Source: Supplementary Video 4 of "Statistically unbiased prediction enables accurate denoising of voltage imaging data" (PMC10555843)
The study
The authors developed SUPPORT, a self-supervised neural network that estimates each pixel from its neighbours in space and time, without using the pixel itself, and tested it on noisy voltage imaging and other microscopy data.

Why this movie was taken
It is a test on population recordings in living animals. It shows larval zebrafish spinal cord; excitatory (vGlut2a) neurons express zArchon1, a voltage indicator that brightens when the membrane depolarises. Light-sheet microscopy, 1,000 frames per second. Top left: raw recording; below it, the same recording after SUPPORT. In the paper's matching figure, the slowly varying baseline is grey and activity above it is overlaid in a hot colour map (dark red to yellow to white). Blue, orange, yellow and purple boxes are enlarged below as raw and denoised pairs. Right: one trace per box over a short time window; coloured line denoised, grey line apparently raw (as in that figure); the white vertical line appears to mark the current time. Printed clock: 10.600 to 11.200 s. No scale bar.

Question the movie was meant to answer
How do the images and the voltage traces of individual regions compare before and after processing?

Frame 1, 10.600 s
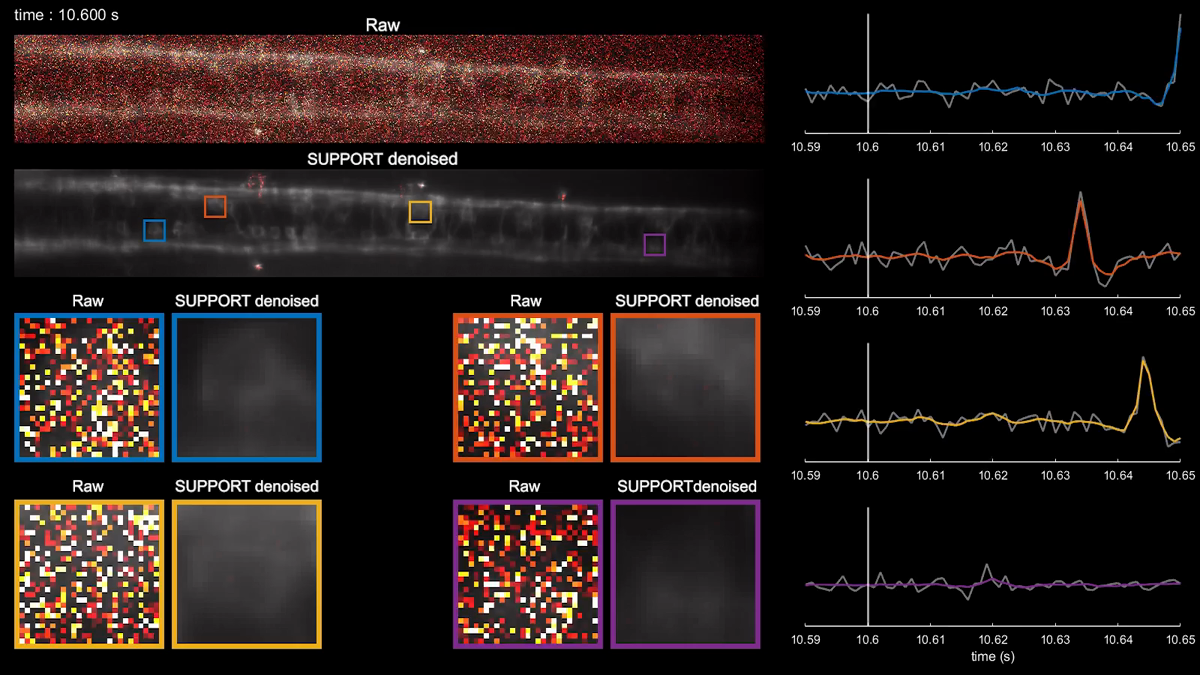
This is the spinal locomotor network of a larval zebrafish, seen through its vGlut2a neurons, which release glutamate. From other work, such excitatory interneurons drive motor neurons and one another, and during swimming they fire in rhythmic bursts that alternate between left and right and travel toward the tail. Their membranes carry zArchon1, which brightens on depolarisation, so both spikes and smaller potentials can be read optically. The two bright bands along the cord are probably dense axon and dendrite tracts on either side, with dimmer cell bodies between them.

A spike lasts only a few milliseconds, so each 1 ms exposure collects few photons. The experiment asks whether denoising can recover such brief events without erasing or inventing them.

At 10.600 s, the four boxed regions are near rest: their denoised close-ups show only baseline fluorescence and their traces are flat, so the scattered apparent activity in the raw images is most likely photon noise. A few signals at the cord's margins cannot be assigned to neurons. The traces, which run ahead of the clock, show the orange region spiking near 10.634 s, dipping afterwards as in an afterhyperpolarisation, then yellow near 10.644 s and blue rising by 10.650 s. Purple stays almost flat.

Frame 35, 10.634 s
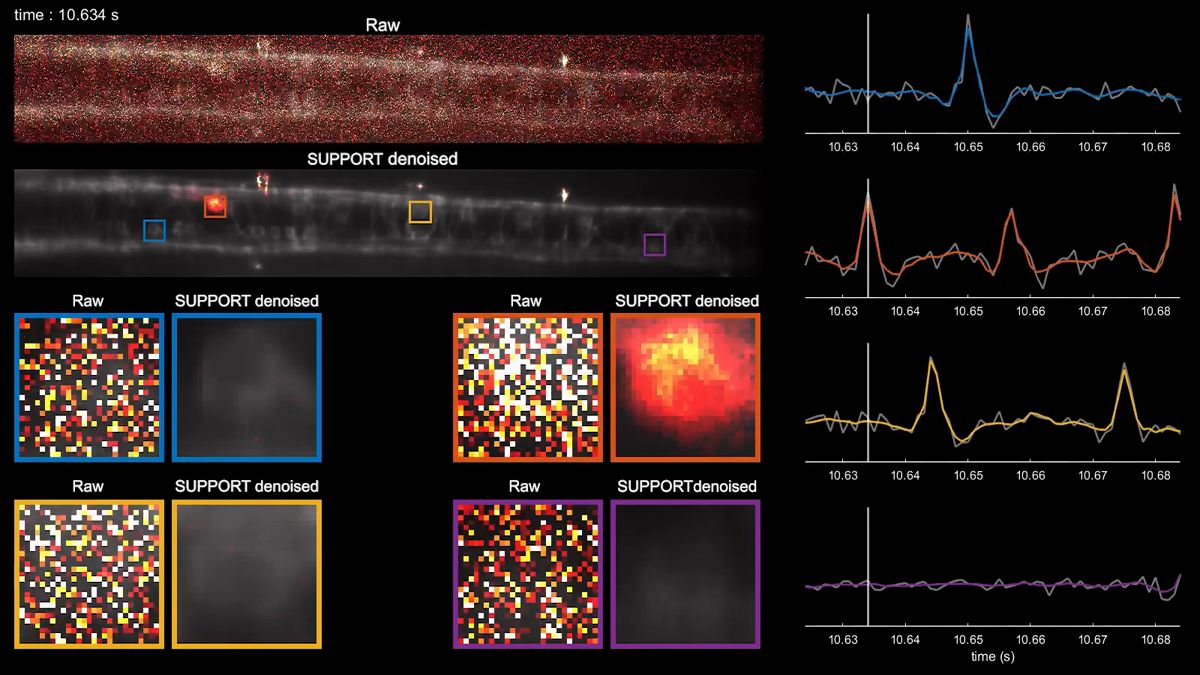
The excitatory network wakes from rest. No neuron is active until about 10.614 s; then single cells fire in turn. The neuron across the cord from yellow spikes at 10.620 s, and its processes light up as they loop round yellow. One just tailward of blue is lit at 10.624 s and dark by 10.628 s.

The neuron in the orange region fires an action potential at 10.634 s. Its zArchon1 signal fills a rounded, soma-sized patch that was at baseline at 10.628 s, while the other three boxed regions stay quiet. Sodium channels probably drive the upstroke, and potassium channels the repolarisation and the dip after it. A shallower dip also precedes the spike, which potassium channels opened by that spike cannot explain; brief inhibition or baseline subtraction could. The patch is brightest where resting fluorescence was highest, probably because more labelled membrane lies there.

The raw close-up also gains bright pixels, and the raw trace shows the same peak and both dips, slightly larger, so denoising did not invent the spike but may trim its extremes.

A spot at the cord's margin has stayed bright since about 10.616 s, too long for one spike.

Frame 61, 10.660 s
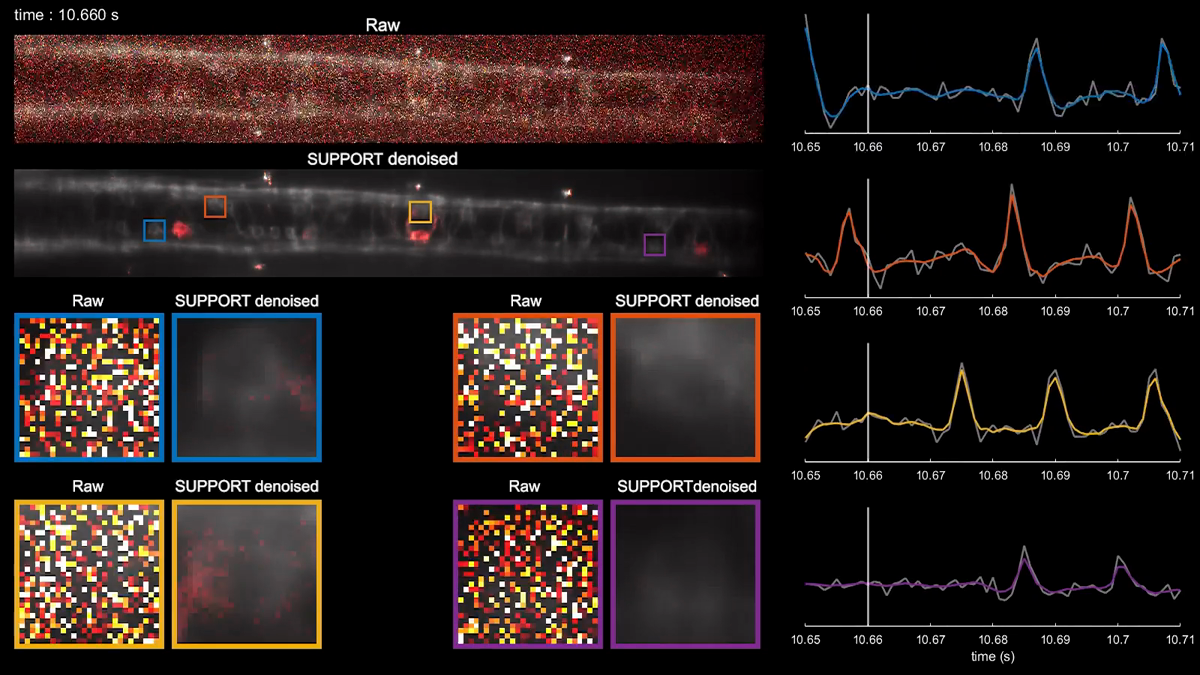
Excitatory neurons along the cord fire in turn, each for only a few milliseconds. Yellow spikes at 10.644 s within a few milliseconds of several others, including the neuron across the cord from it and cells between it and orange. Blue peaks near 10.650 s and is fading by 10.652 s; orange fires again near 10.657 s and is back at baseline by 10.660 s. Purple stays silent.

At 10.660 s other neurons are active: one next to blue, one tailward of purple, and again the neuron across from yellow, which has now fired at 10.620, 10.644 and 10.660 s. Yellow itself shows only a faint patch at one edge and a bump in its trace, far below spike height. A similar bump accompanied its neighbour's spike at 10.620 s. The neighbour's lit processes loop round yellow and pass along the edge where the patch lies, so the bump is probably their light, not yellow's own depolarisation. A small input to yellow below threshold cannot be excluded.

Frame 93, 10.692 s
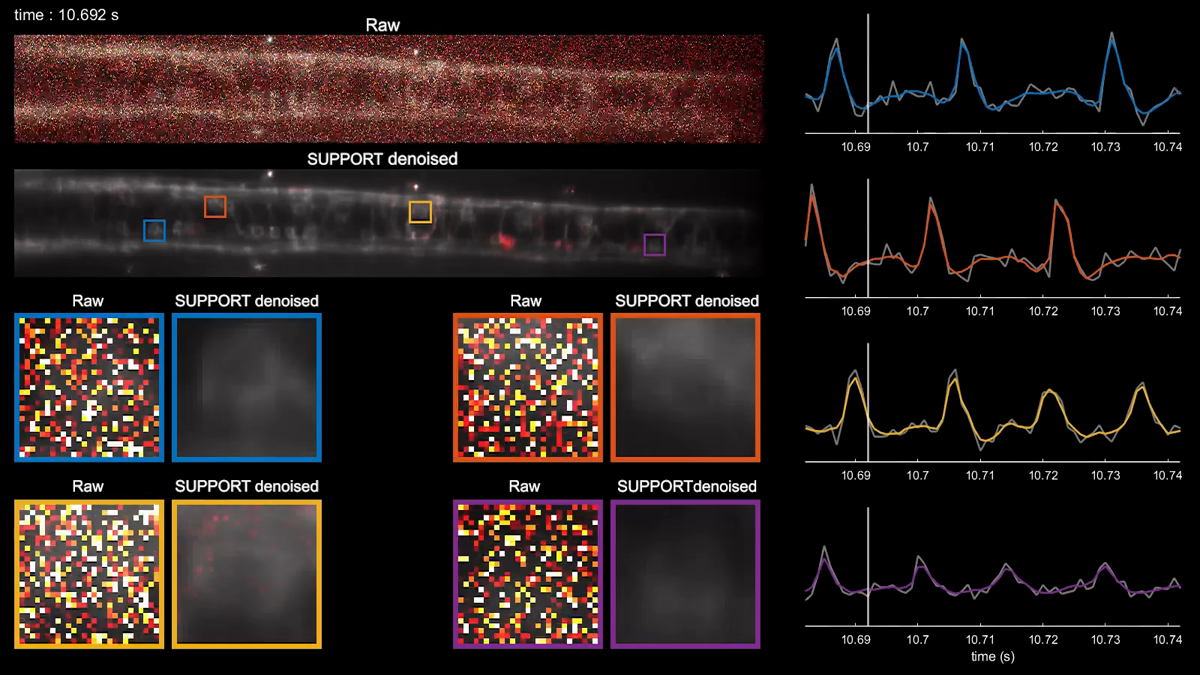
The excitatory network breaks into its first broad volley. Of 22 neurons that can be followed one by one, 19 fire between about 10.678 and 10.690 s, where earlier volleys held about seven. Six, spread along the cord, are active near 10.680 s. Orange follows at 10.683 s, cells between it and yellow near 10.685 s, and blue at 10.687 s, so the volley lasts about 10 ms and is not one simultaneous event. A shared excitatory drive, mutual excitation or both probably recruits so many cells.

Yellow fills with zArchon1 signal near 10.675 s, fires again at 10.690 s and is nearly repolarised at 10.692 s, so it brackets the volley. The neuron across from it fires at 10.680 s while yellow is at rest, so the two can fire separately. At 10.692 s one neuron between yellow and purple is active.

Purple joins at 10.685 s across a soma-sized patch. Its rise is small but lasts only about 4 ms, as a spike does, and its resting fluorescence is the dimmest of the four. It may be a weakly detected spike. Denoising trims it by roughly a third.

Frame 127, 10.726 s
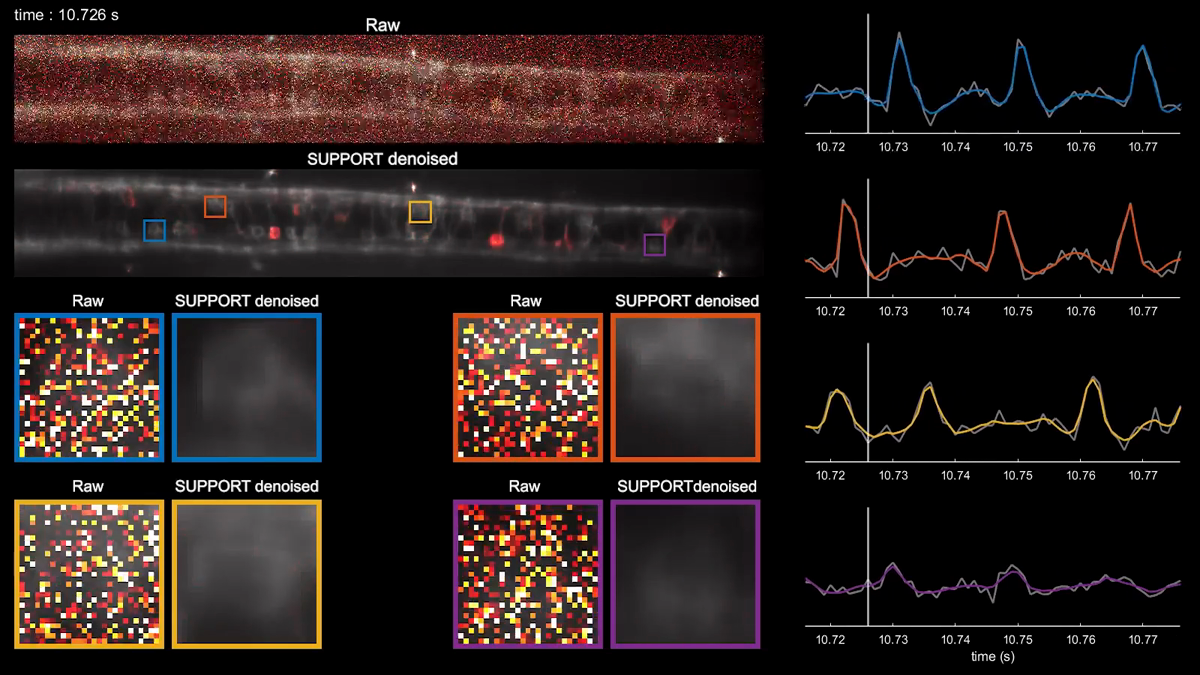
The excitatory network sustains repetitive firing in broad volleys about 10 to 15 ms apart. Many followed neurons fire near 10.699, 10.714 and 10.724 s, with fewer between. The third volley lights several neurons around and tailward of orange at once, mostly on orange's side of the cord, and part of the fibre tract beside them.

The neurons do not share one rate. By trace, orange fires at 10.702 and 10.722 s and blue at 10.707 s, each about 20 ms after its last spike, while yellow fires at 10.706 and 10.721 s, keeping 15 ms. In other work, all segments share one frequency during swimming. These neurons therefore probably join some volleys and miss others, or are not all locked to one rhythm.

Purple depolarises across a soma-sized patch at 10.700 and 10.714 s, fading by 10.716 s, so its small peaks are real depolarisations. Both come 6 to 7 ms before yellow, but two cycles cannot show a fixed order.

At 10.726 s all four are silent, with orange in its post-spike dip, while one neuron adjoining purple and others between the boxes are active. Activity has passed to other cells, not stopped.

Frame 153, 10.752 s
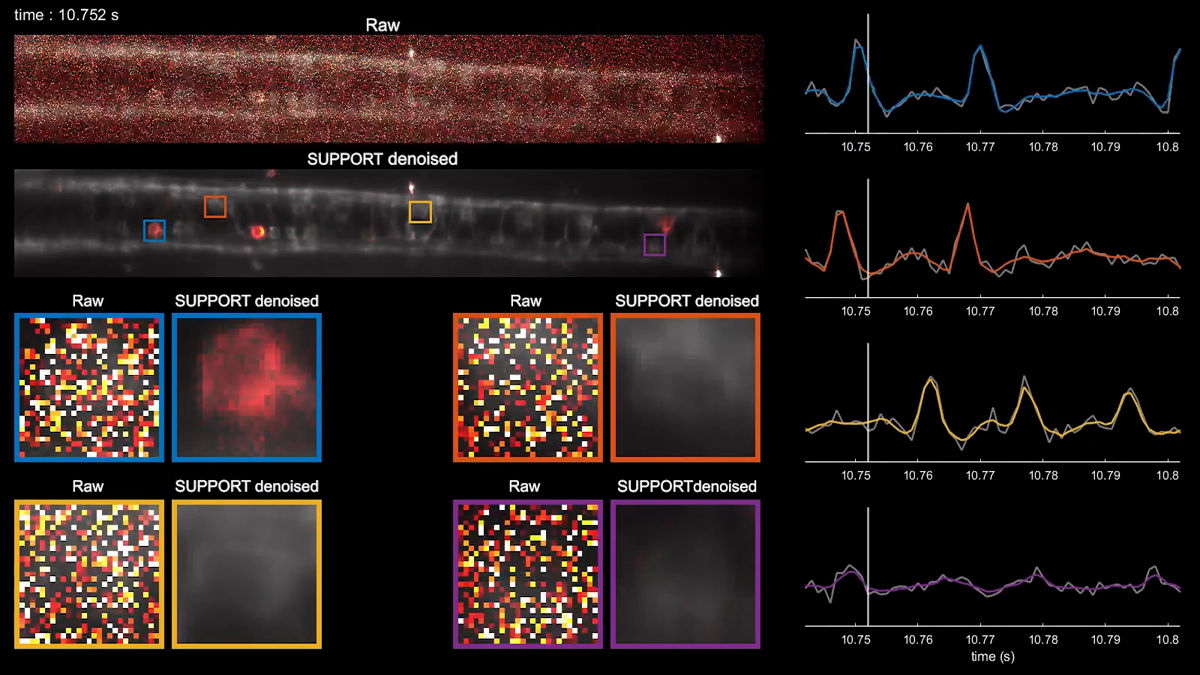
The excitatory neurons stay active, dispersed at first and then gathered in another volley: about 16 of the 22 followed neurons fire between 10.743 and 10.752 s. Cells between yellow and purple fire early in it, orange peaks at 10.748 s, and purple and blue by about 10.750 s. The volley therefore does not travel simply toward the tail.

Yellow's soma lights fully at 10.736 s, 15 ms after its last spike, yet it stays silent through this volley, so a neuron need not join every one. Purple is lit across a soma-sized patch at 10.730 s and more weakly near 10.749 s. It led yellow by 6 ms the first time, but yellow does not fire after the second, so their timing is loose.

Blue follows orange by about 9 ms at 10.731 s but only 2 to 3 ms at 10.750 s. So variable a delay argues against orange simply driving blue.

At 10.752 s blue is still repolarising, while neurons beside purple and well tailward of blue are active.

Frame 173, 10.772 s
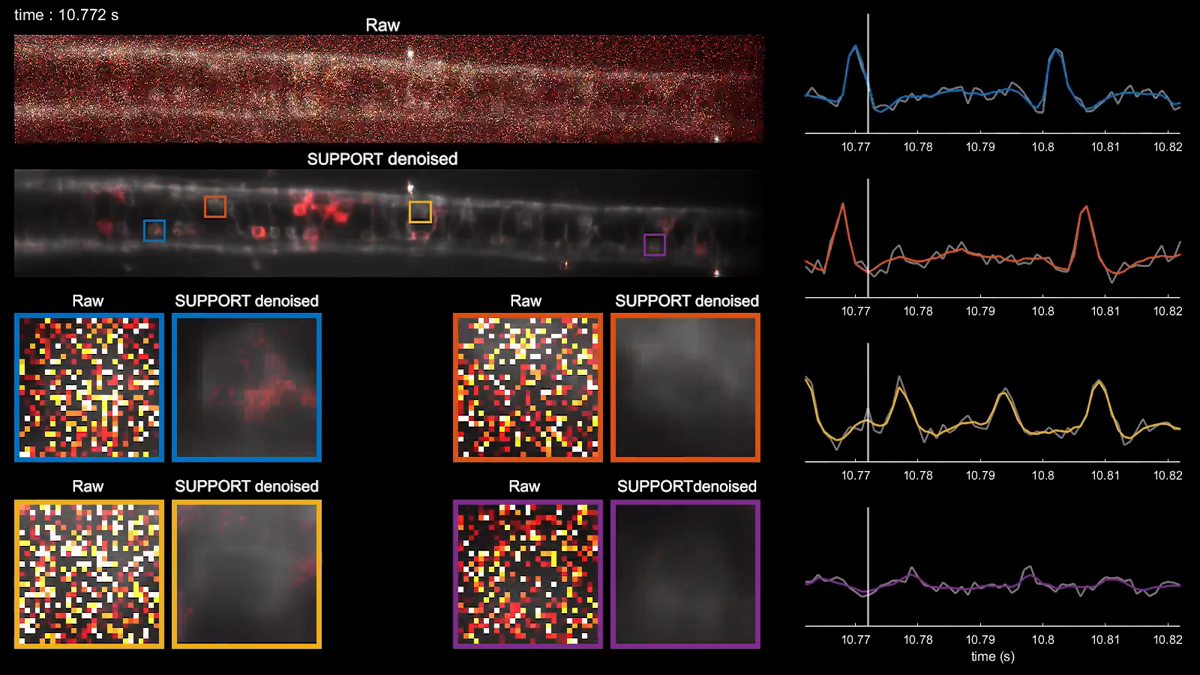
After sparse firing, the excitatory neurons gather into another volley. Yellow is faintly lit at 10.760 s, filled at 10.762 s and dark by 10.764 s, and only scattered cells are active at 10.764 and 10.768 s. About ten followed neurons then fire within 6 ms: orange at 10.768 s, blue and the neuron just tailward of it together at 10.770 s, and at 10.772 s a cluster of adjacent cell bodies between orange and yellow, with several cells around blue. Blue is fading by then.

The cluster is compact, unlike the broad volleys at 10.685 and 10.748 s, in which active cells were spread along the cord. Shared synaptic input probably recruits it, though mutual excitation among neighbours could too, and some glow may spread between touching cells.

Blue fires only 2 ms after orange, where it lagged 9 ms at 10.731 s, again too variable for orange simply driving blue. Purple, faintly lit at 10.764 s, now trails yellow by about 2 ms where it led before, so their phase relation is not fixed.

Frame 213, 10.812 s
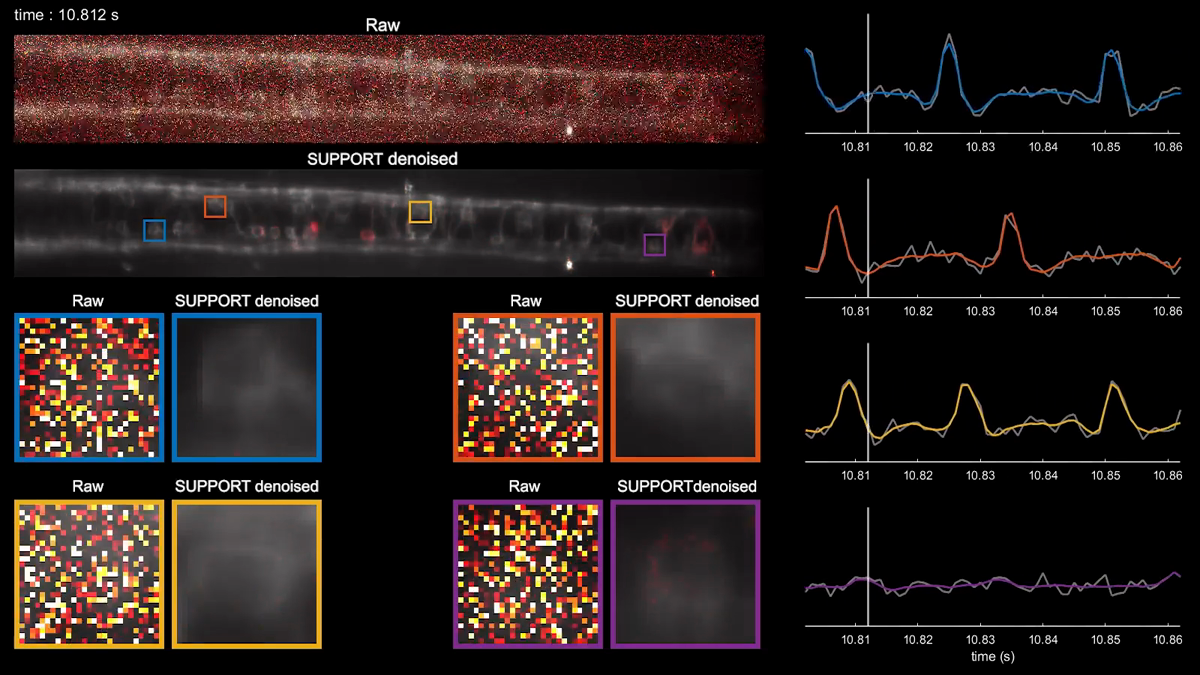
The excitatory network falls back to sparse activity, then fires a smaller volley. The cluster between orange and yellow is mostly dark by 10.776 s, so its joint firing lasted only milliseconds, and single cells or small groups follow. Near 10.807 s about nine followed neurons fire within 6 ms, including orange, the neuron just tailward of blue, the one across from yellow, and then yellow.

By trace, yellow fires at 10.777, 10.794 and 10.809 s, still about every 15 to 17 ms. Blue, silent for 32 ms, fires at 10.802 s and is still lit around its rim at 10.804 s. Orange's 39 ms gap is about twice its earlier interval, which suits a skipped cycle. A low hump in its trace near 10.787 s could be a depolarisation below threshold, but its soma shows no signal at 10.784 or 10.792 s, so that evidence is weak.

Purple's depolarisations weaken, leaving only a barely visible rim by 10.812 s. It has followed yellow by about 2 to 4 ms over four cycles, steadier than before, though without a clear mechanism.

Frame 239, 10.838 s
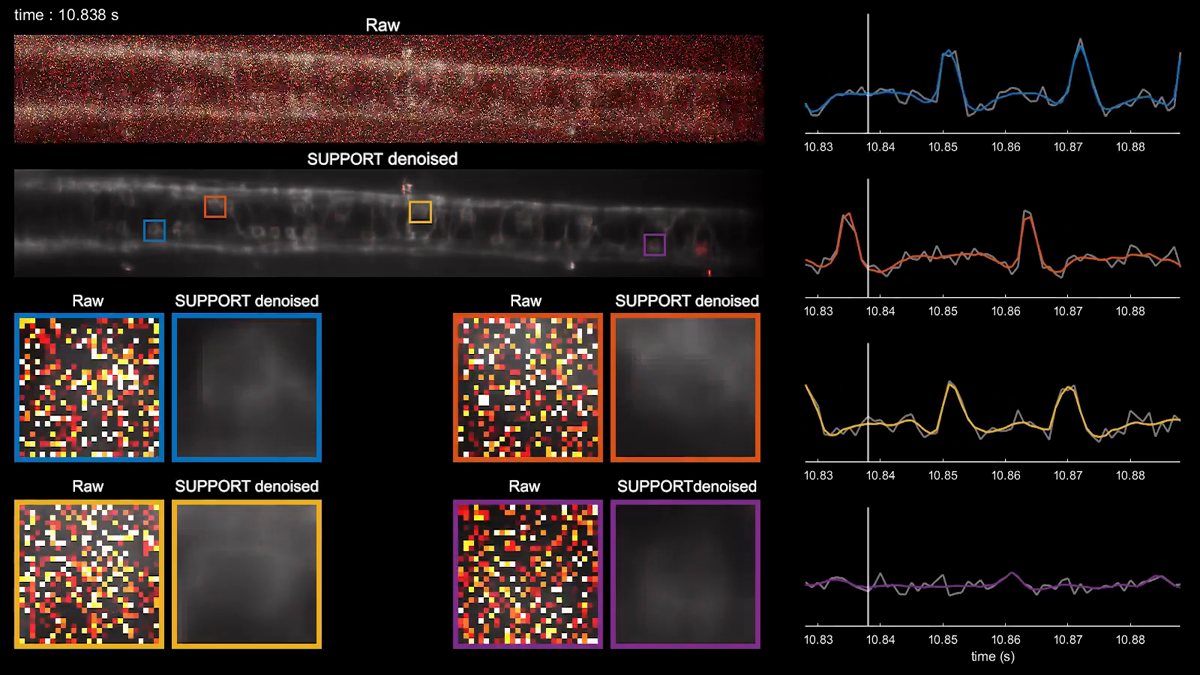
The excitatory network keeps firing at a slower pace: across the followed neurons the typical interval has lengthened from about 19 ms to about 25 ms. Each spike still lasts only a few milliseconds. Blue's whole soma lights at 10.824 s together with the neuron just tailward of it, yellow's at 10.828 s and orange's at 10.834 s, and each is dark within a few milliseconds. Other single cells and small groups fire among them, including a strong spike just tailward of yellow at 10.816 s. At 10.838 s the boxed somata are at baseline, orange in its post-spike dip, and few other cells are active.

Weaker shared drive would slow many cells together, but stronger inhibition or recovery after intense firing would do the same.

Blue and yellow fire about 3 ms apart. Cells with intervals near 20 ms will often come this close by chance, so one pairing does not show a common input. Purple shows only a slight rise about 5 ms after yellow's spike and no clear patch, so it has nearly dropped out.

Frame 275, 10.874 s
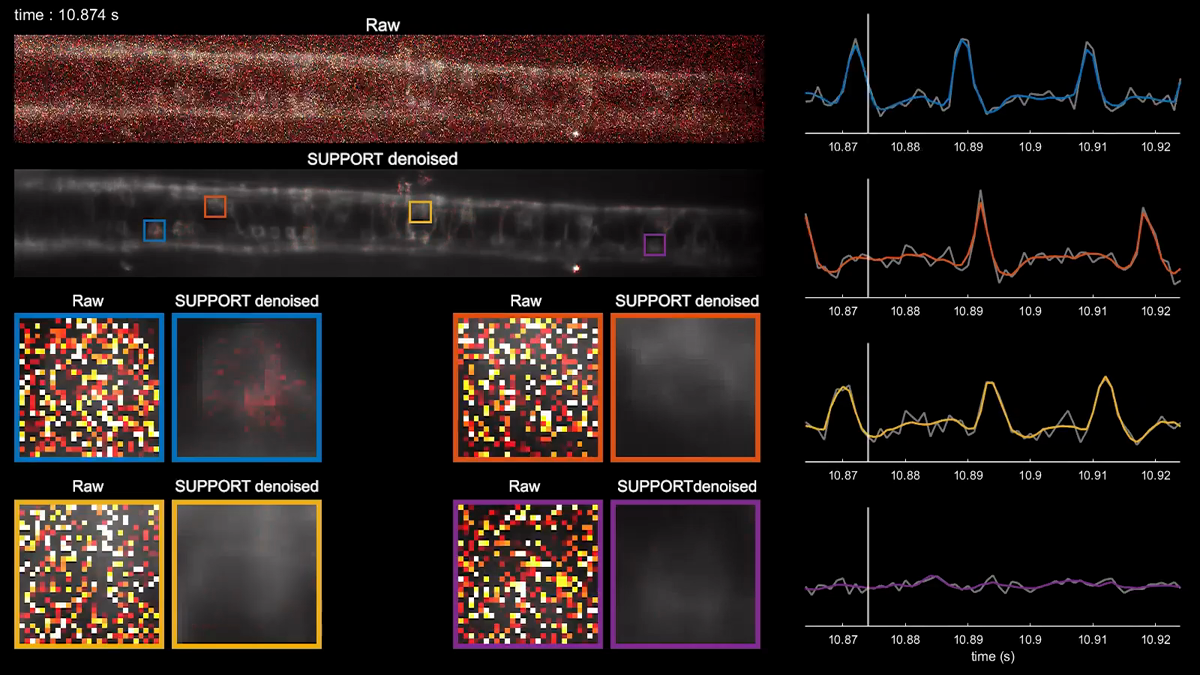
The excitatory network alternates brief, scattered events with a local burst around yellow. At 10.850 s blue depolarises strongly together with the neuron just tailward of it, while yellow is on its upstroke and peaks at 10.852 s. Near 10.870 s yellow fires with the neuron across the cord and one just tailward of it, and the looping processes of its opposite neighbour light up round it. Blue follows at 10.872 s and is still repolarising at 10.874 s.

The order of blue and yellow reverses between these two cycles, which argues against one simply driving the other.

Yellow's patch lies to one side at 10.850 s and is partial at 10.868 s, but fills the whole soma 2 ms later each time. These partial patches are therefore one neuron caught on its upstroke.

Blue's interval shortens from 26 to 21 ms, so the slowing is not steady. Orange holds at 28 to 29 ms. Purple's faint soma-sized patch at 10.862 s matches its small trace rise, again suggesting a real depolarisation. A spot at the cord's margin brightens over more than 10 ms, too slowly for a spike.

